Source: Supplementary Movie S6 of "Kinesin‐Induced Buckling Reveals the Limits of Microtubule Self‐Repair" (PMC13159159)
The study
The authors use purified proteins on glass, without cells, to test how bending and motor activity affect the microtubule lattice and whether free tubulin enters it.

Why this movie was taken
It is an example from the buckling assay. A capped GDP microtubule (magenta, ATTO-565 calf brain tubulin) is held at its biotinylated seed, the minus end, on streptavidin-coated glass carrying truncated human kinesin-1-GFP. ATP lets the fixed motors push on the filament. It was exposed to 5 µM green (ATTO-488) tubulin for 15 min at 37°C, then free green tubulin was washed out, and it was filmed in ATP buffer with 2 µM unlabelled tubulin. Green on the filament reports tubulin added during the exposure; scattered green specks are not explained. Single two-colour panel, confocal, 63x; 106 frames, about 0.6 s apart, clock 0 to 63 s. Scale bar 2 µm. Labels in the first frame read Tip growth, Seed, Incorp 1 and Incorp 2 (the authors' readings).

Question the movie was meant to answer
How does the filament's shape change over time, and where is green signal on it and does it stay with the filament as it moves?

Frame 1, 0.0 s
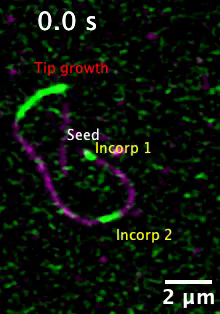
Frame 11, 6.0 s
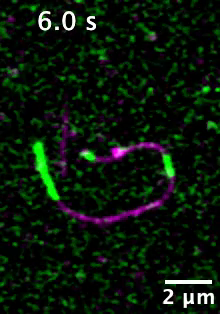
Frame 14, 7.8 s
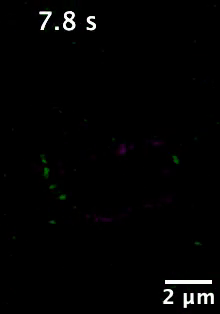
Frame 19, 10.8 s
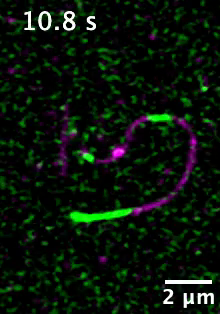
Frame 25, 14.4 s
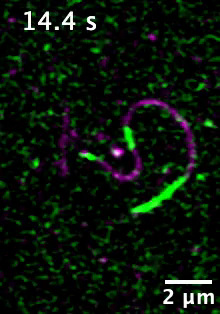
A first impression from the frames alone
The internal patch looks like whole-wall new lattice, as poor in ATTO-565 as the grown tip. Seen: the loop patch keeps a length of about 1 µm and its contour position through every bend. It shows almost no ATTO-565, while the shaft on both sides does. The stationary neighbour's ATTO-565 shows through when the patch crosses it (about 48.6-54 s), so the display can reveal the older dye there. Inference: this is more than scattered dimer exchange, because most protofilaments appear replaced over about 1 µm. Either repair went very far, or the filament was severed, regrew from the seed-side plus end and rejoined the distal piece. Rejoining would be notable in itself, because the distal ATTO-565 shaft still lies beyond the patch. Entry happened before filming, so the movie cannot choose between these routes.

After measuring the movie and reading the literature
Green patch replaces part of microtubule's old wall
On one kinesin-bent microtubule, a 1 µm green patch has lost much of its original red-labelled tubulin, but the authors' own line scan of what appears to be the same filament still shows red there, so replacement of the whole wall is not shown.

What would settle the question is missing. Raw two-channel data were not available, and tubulin entry was not filmed. The authors' own line scan counts against the boldest claim, that the patch is as poor in old tubulin as the grown tip. In Supplementary Fig. S4d, which appears to show this filament, magenta remains visible through the patch at roughly half its nearby level (read by eye, background unknown).

The milder observation holds, for one patch on one filament. The green patch keeps a length near 1 µm and a fixed contour position. Its red signal is below half that of the flanks in 73 of 75 usable frames. In the time average it is 18, against 57 or more in every unpatched stretch, although in 11 of 75 single frames some unpatched stretch reads lower. Red in the patch exceeds red in the tip in 54 of 75 frames. Green in the patch is about 0.7 of the tip in two dim frames and 0.77-0.83 from profile widths. The display clips green in both places, which makes them look more alike than they are. A simulated video codec shows that 20% retained red would give the observed ratio. Red does show where the patch crosses the stationary neighbour, in 6 of 6 scored frames, but nearby shaft contributes to that control.

These measures disagree on the exact fraction. Between about half and nine tenths of the wall was probably replaced (inference). That is more than scattered dimer exchange and less than a demonstrated whole-wall rebuild.

Three of three patches measured in the two other incorporation movies also show red dips, some partial. The source paper reports such dips, reads them as replacement of a significant proportion of the lattice, and plots lateral incorporation with a median near 45% and a few values near 90%. Micrometre-long repair after kinesin damage and filling of gaps over 1 µm are known elsewhere.

Deep, probably incomplete self-repair is the best explanation (about 78%). Break, regrowth and rejoining remains possible at about 8%. Sharp edges and a missing bright cap are compatible with it, but edges are near optical resolution and a short cap could be hidden. Retained magenta and the reported fate of broken filaments speak against it. In 16 sampled frames of the breakage movie no clear rejoining is seen; one apparent gap could not be followed.

The finding is therefore already in the paper. Only the untested rejoining idea is additional.

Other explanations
1. Break, regrowth and end-to-end rejoining, about 0.08. FOR: sharp edges and near-tip red; no bright 40%-labelled cap at the tip base and an internal bright spot, though speckle or a very short cap explain these. AGAINST: magenta retained in the patch in S4d, where regrown lattice should have none; broken buckling filaments are reported to disassemble even in 5 µM tubulin; separated pieces in sampled Movie S7 frames, with one unfollowed ambiguous frame.

2. Joining of two separate microtubules, about 0.04. AGAINST: no seed or cap signal at the patch edge; the bright spot is about 1.4 µm from it; retained magenta.

3. Display clipping, background subtraction or video coding makes the patch look emptier than it is. As the whole cause, about 0.07: the dip is also in the authors' line scan and red shows at the neighbour crossing (imperfect control). As a contributor it is likely: green is clipped, the Methods use background subtraction and smoothing, and S4d retains more magenta than the movie.

4. A green fragment stuck alongside, about 0.03. AGAINST: it would not lower red.

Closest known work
Nearest: PMC13159159 (source, opened). Same patch, and the same reading of large lattice replacement, quantified over 36 buckling incorporations for length. Left as new: only the untested rejoining idea.

PMC7611741 (opened): kinesin gliding on capped GDP microtubules gives micrometre-long new-tubulin stretches, sometimes with anti-correlated old dye. Differs: gliding, not anchored buckling.

PMC7280784 (opened): gaps over 1 µm in Taxol-washout microtubules fill with green tubulin, scored complete or partial. Differs: damage not by motors.

PMC13345139 (opened): repair sites in kinesin-1-damaged microtubules, median 1.33-1.40 µm, flanked by old lattice. Differs: motor construct, CLASP2 question.

PMC4999061 (abstract only): Taxol microtubules anneal end to end in vitro; not under motors.

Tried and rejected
Green ratio from normal frames: both regions saturated, so dim frames 16 and 17 and profile widths were used. Bead crossing as positive control: no usable pixels. Edge sharpness as a severing test: all edges near optical blur. Missing cap as proof of a break: a short cap could be hidden. My first estimate of 8-12 of 13 protofilaments: withdrawn as too narrow, because S4d shows roughly half the magenta retained. Single-frame comparison with unpatched shaft: fails in 11 of 75 frames. Looking for rejoining in Movie S7: 16 sampled frames only, one ambiguous. Literature searches on annealing gave weak leads.

